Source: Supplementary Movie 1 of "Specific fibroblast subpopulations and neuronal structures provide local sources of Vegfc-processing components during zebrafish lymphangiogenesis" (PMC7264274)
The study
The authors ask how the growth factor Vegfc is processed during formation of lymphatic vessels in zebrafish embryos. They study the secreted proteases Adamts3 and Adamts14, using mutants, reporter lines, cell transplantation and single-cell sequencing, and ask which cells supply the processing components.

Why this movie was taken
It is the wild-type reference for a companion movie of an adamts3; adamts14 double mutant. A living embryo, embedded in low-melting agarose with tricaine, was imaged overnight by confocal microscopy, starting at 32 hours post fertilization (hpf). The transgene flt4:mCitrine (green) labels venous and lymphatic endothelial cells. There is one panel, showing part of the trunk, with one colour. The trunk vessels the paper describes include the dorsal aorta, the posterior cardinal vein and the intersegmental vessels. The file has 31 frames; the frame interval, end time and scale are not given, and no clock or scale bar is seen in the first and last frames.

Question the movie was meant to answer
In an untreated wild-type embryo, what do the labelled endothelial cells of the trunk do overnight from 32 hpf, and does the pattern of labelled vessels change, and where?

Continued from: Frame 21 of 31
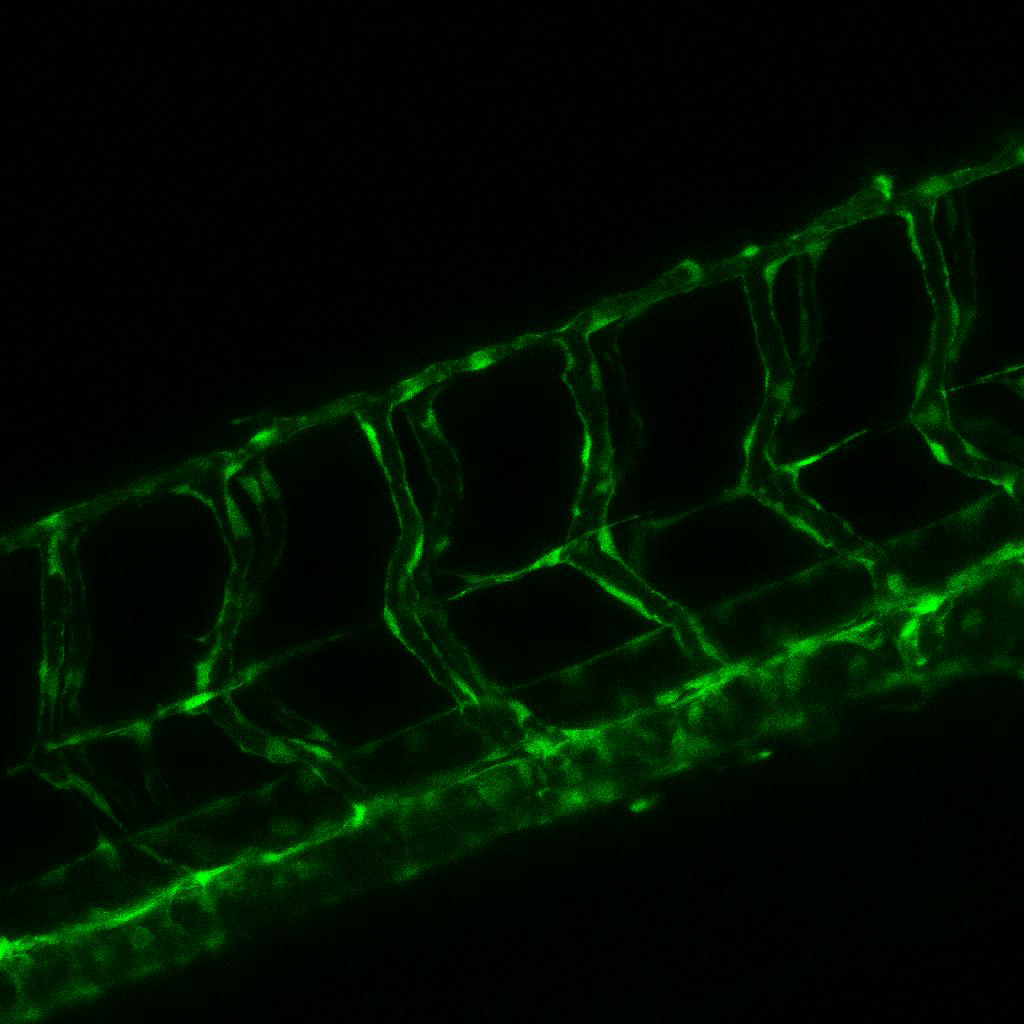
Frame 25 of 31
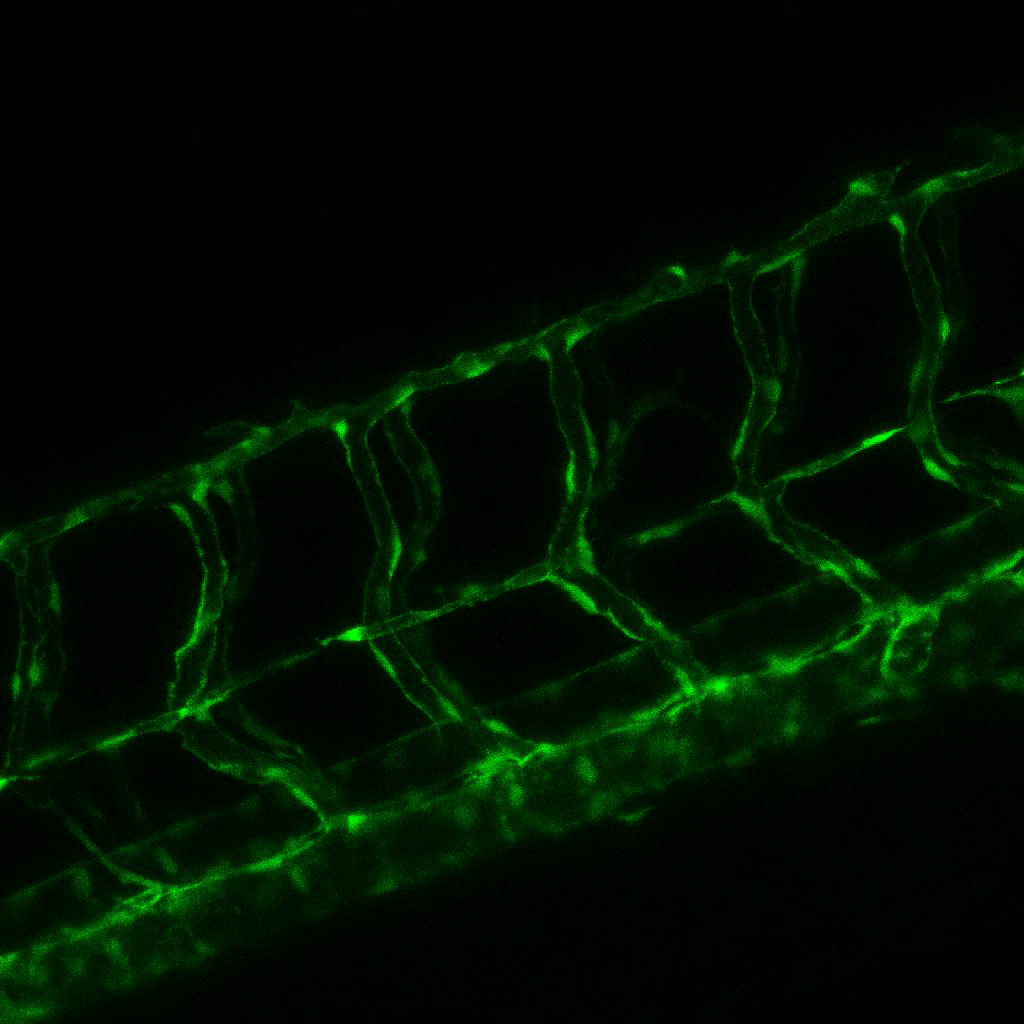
The candidate lymphatic precursors are now migrating along the horizontal myoseptum and joining into a nearly continuous chain across segments. The clearest one has moved its cell body: the bright flt4:mCitrine-positive bulge left the first connected vessel, travelled about one segment in three frame intervals, crossed the middle stem without obviously merging into it, then stopped just beyond. Its tip now meets, or nearly meets, the strand coming from the lead sprout's vessel, although the two may lie at different depths. This looks like extending a leading process, then pulling the body forward, while a strand behind it, partly double-edged, still reaches the first vessel. A dimmer strand with its own body ran beside the leader as it passed, so the doubling is at least partly overlapping cells; a lumen is not shown.

The third connected vessel's cell likewise shifted its body almost to the next stem. On its other side, the dim cell has thickened and is joined to the third vessel, but stops short of the first.

The connected stems remain intact, supporting departure of cells without loss of the veins. Beyond the free-climbing cell, another stem completed its switch: its bridge to the aorta broke, the root left on the aortic wall faded, and the path to the cardinal vein thickened. A fainter vessel beside the first connected one has begun to arch out a new branch.

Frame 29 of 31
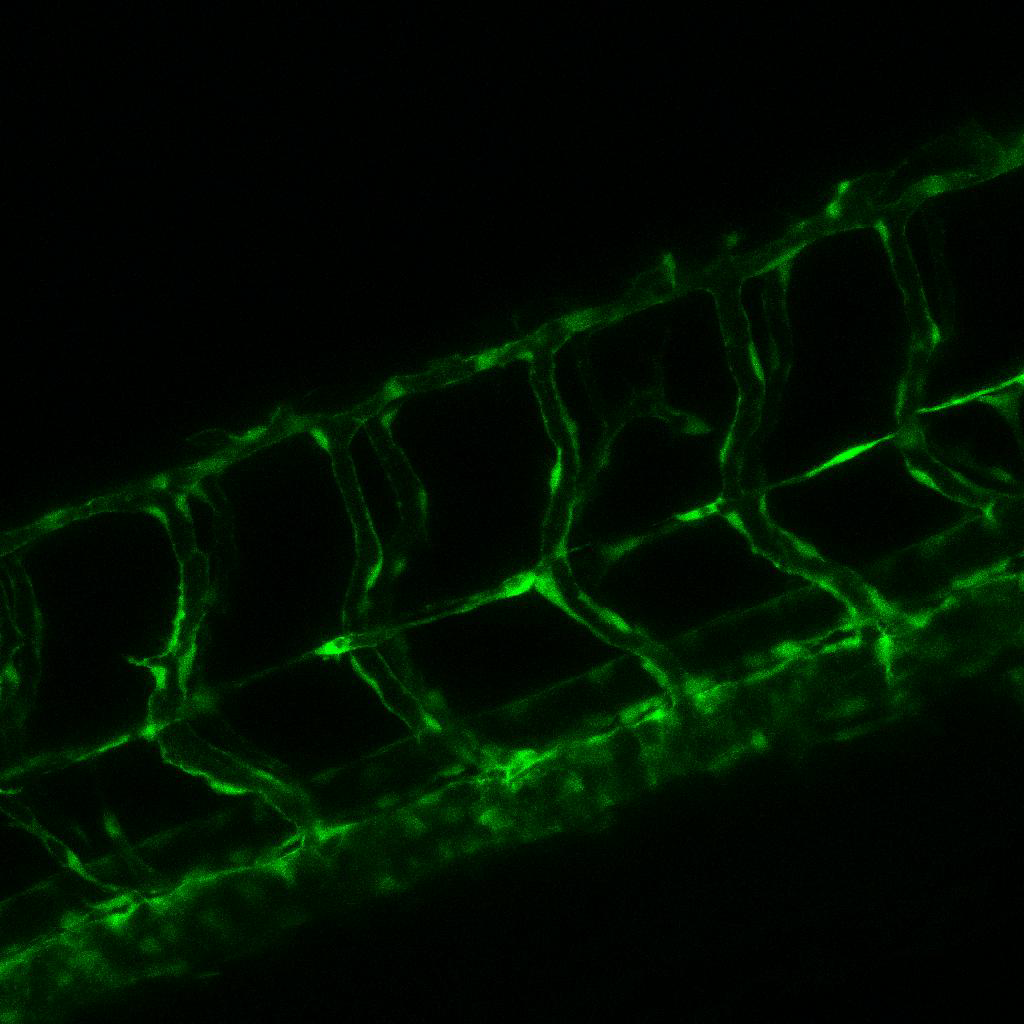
The myoseptal chain is now filling its remaining gaps by cells extending toward one another, while the leading cells hold their place. The thickened cell between the third and first connected vessels has reached toward the first as a thin, nearly continuous strand, and a bright flt4:mCitrine-positive body has gathered at the third vessel's bend, probably a cell following the same path. At the stem beyond, another strand has closed the short gap left earlier.

The clearest migrating cell stays beside the middle stem, as does the third vessel's cell in its segment, so fast migration has given way to pausing. The strand toward the lead sprout's vessel remains but has thinned. Behind the paused cell, a body now bulges at the first vessel's bend, favouring a second cell joining the route over a lumen as the cause of the double edges. The free-climbing cell's ventral limb has not been withdrawn: a brighter body has appeared low on it, so it may be carrying another cell up from the vein.

From the lead sprout's stem, an elongated bright cell has suddenly put out a forked process just above the myoseptum; whether it will leave is undecided. The branch from the fainter vessel near the first one has lengthened, so remodelling continues in blood vessels too.

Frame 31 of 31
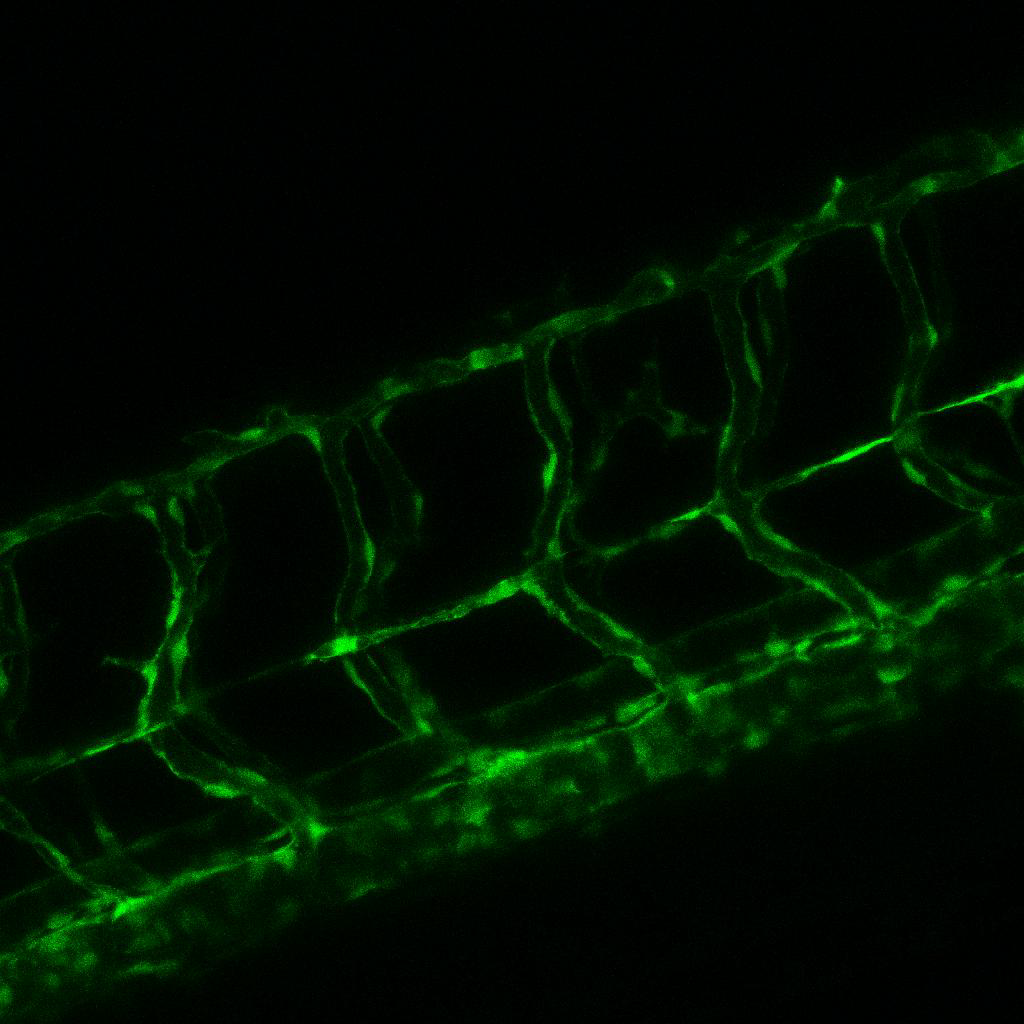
The myoseptal chain ends the movie still assembling, with cells joining and changing shape rather than making long moves. At the first connected vessel, the flt4:mCitrine-positive bulge has stretched away from the bend along the strand, which is now thicker and brighter. This supports a second cell following the paused leader, though no boundary between them is resolved. The leader drew out to a point and then shortened again beside the middle stem, probably probing; the strand ahead remains thin. The third vessel's cell briefly rounded, then flattened without leaving its segment.

The strand between the third and first vessels now curves dorsally near the first stem, possibly touching the fainter branching vessel, so its closure is uncertain. The lead sprout's stem keeps its process, but the cell body has not left.

Overnight, then, wild-type venous cells have sprouted, remodelled intersegmental stems and populated the myoseptum. That is the outcome to compare with the mutant; no finished lymphatic vessel is shown.

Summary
Venous endothelial cells of this wild-type trunk remodelled blood vessels and supplied candidate lymphatic precursors in one overlapping sequence. At 32 hpf (frame 1), arterial-derived intersegmental vessels stood over the aorta, and no flt4:mCitrine-positive strand ran along the myoseptum. By frames 4–8, cells in the dorsal wall of the posterior cardinal vein had sprouted past the aorta at roughly segmental intervals. In frames 8–13, three sprouts appeared to join intersegmental stems, a fourth followed by frame 20, and walls began to enclose lumen-like spaces. Two joined stems visibly lost their aortic roots (by frames 12 and 25), while the middle stem kept its base on the aorta to the end. From about frame 10, processes left the bends of connected stems, and another cell climbed between stems. These cells linked along the myoseptum from frame 17 and moved furthest around frames 21–25, then mostly paused and changed shape through frame 31. In other work, proteolytically activated Vegfc drives this exit through Flt4; neither the ligand nor the proteases are visible here. Later clock times cannot be given because the frame interval is unknown.

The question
The labelled cells sprouted dorsally from the cardinal vein, apparently connected to several intersegmental vessels, and populated the horizontal myoseptum. The pattern therefore changed most between vein and stems (frames 4–25) and along the myoseptum, which was empty in frame 1 and crossed by strands in most segments by frames 25–31. The dorsal longitudinal vessel also became continuous by frame 6. The movie answers this clearly for cell behaviour and location. It answers only partly for fate: no lymphatic marker, resolved flow or finished lymphatic vessel is shown, and dimmer strands may lie at another depth or on the other side of the trunk. One embryo cannot show variability. In the companion double mutant, stems still opened lumen-like spaces but the myoseptum stayed empty to the last frame, which fits the reported loss of lymphatic precursors and intersegmental veins in such mutants (PMC8205915).

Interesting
First, precursors may reach the myoseptum by two routes: from the bends of connected stems, or by a cell climbing freely (frames 10–17). The climbing cell's lower limb persisted, and a brighter body appeared low on it by frame 28, so it may be a path for more cells. Confidence is moderate, because most sprouts elsewhere touch a stem at least briefly (PMC6737902), and dim or deeper contacts could be missed. Photoconverting single venous cells and tracking nuclei in three dimensions would test this.

Second, the leading cell covered about one segment in frames 21–24, crossed the middle stem, then stayed beside it through frame 31. That stem is the one seen to keep its aortic base, so it is probably an artery. Arterial intersegmental vessels are known to guide lymphatic cells once they leave the myoseptum, partly through chemokines (PMC9042226); whether they also make cells stop there is a guess. Ablating that stem, or imaging cxcl12 reporters and mutants, would test it.

Third, a fainter intersegmental vessel near the first connected one arched and branched between segments (frames 24–31), possibly touching a myoseptal strand. This could be late blood-vessel angiogenesis or exchange with the precursors. The branching is fairly certain, the contact is not. Arterial and lymphatic reporters with full-depth stacks, plus Vegfa-receptor inhibition, could separate these.

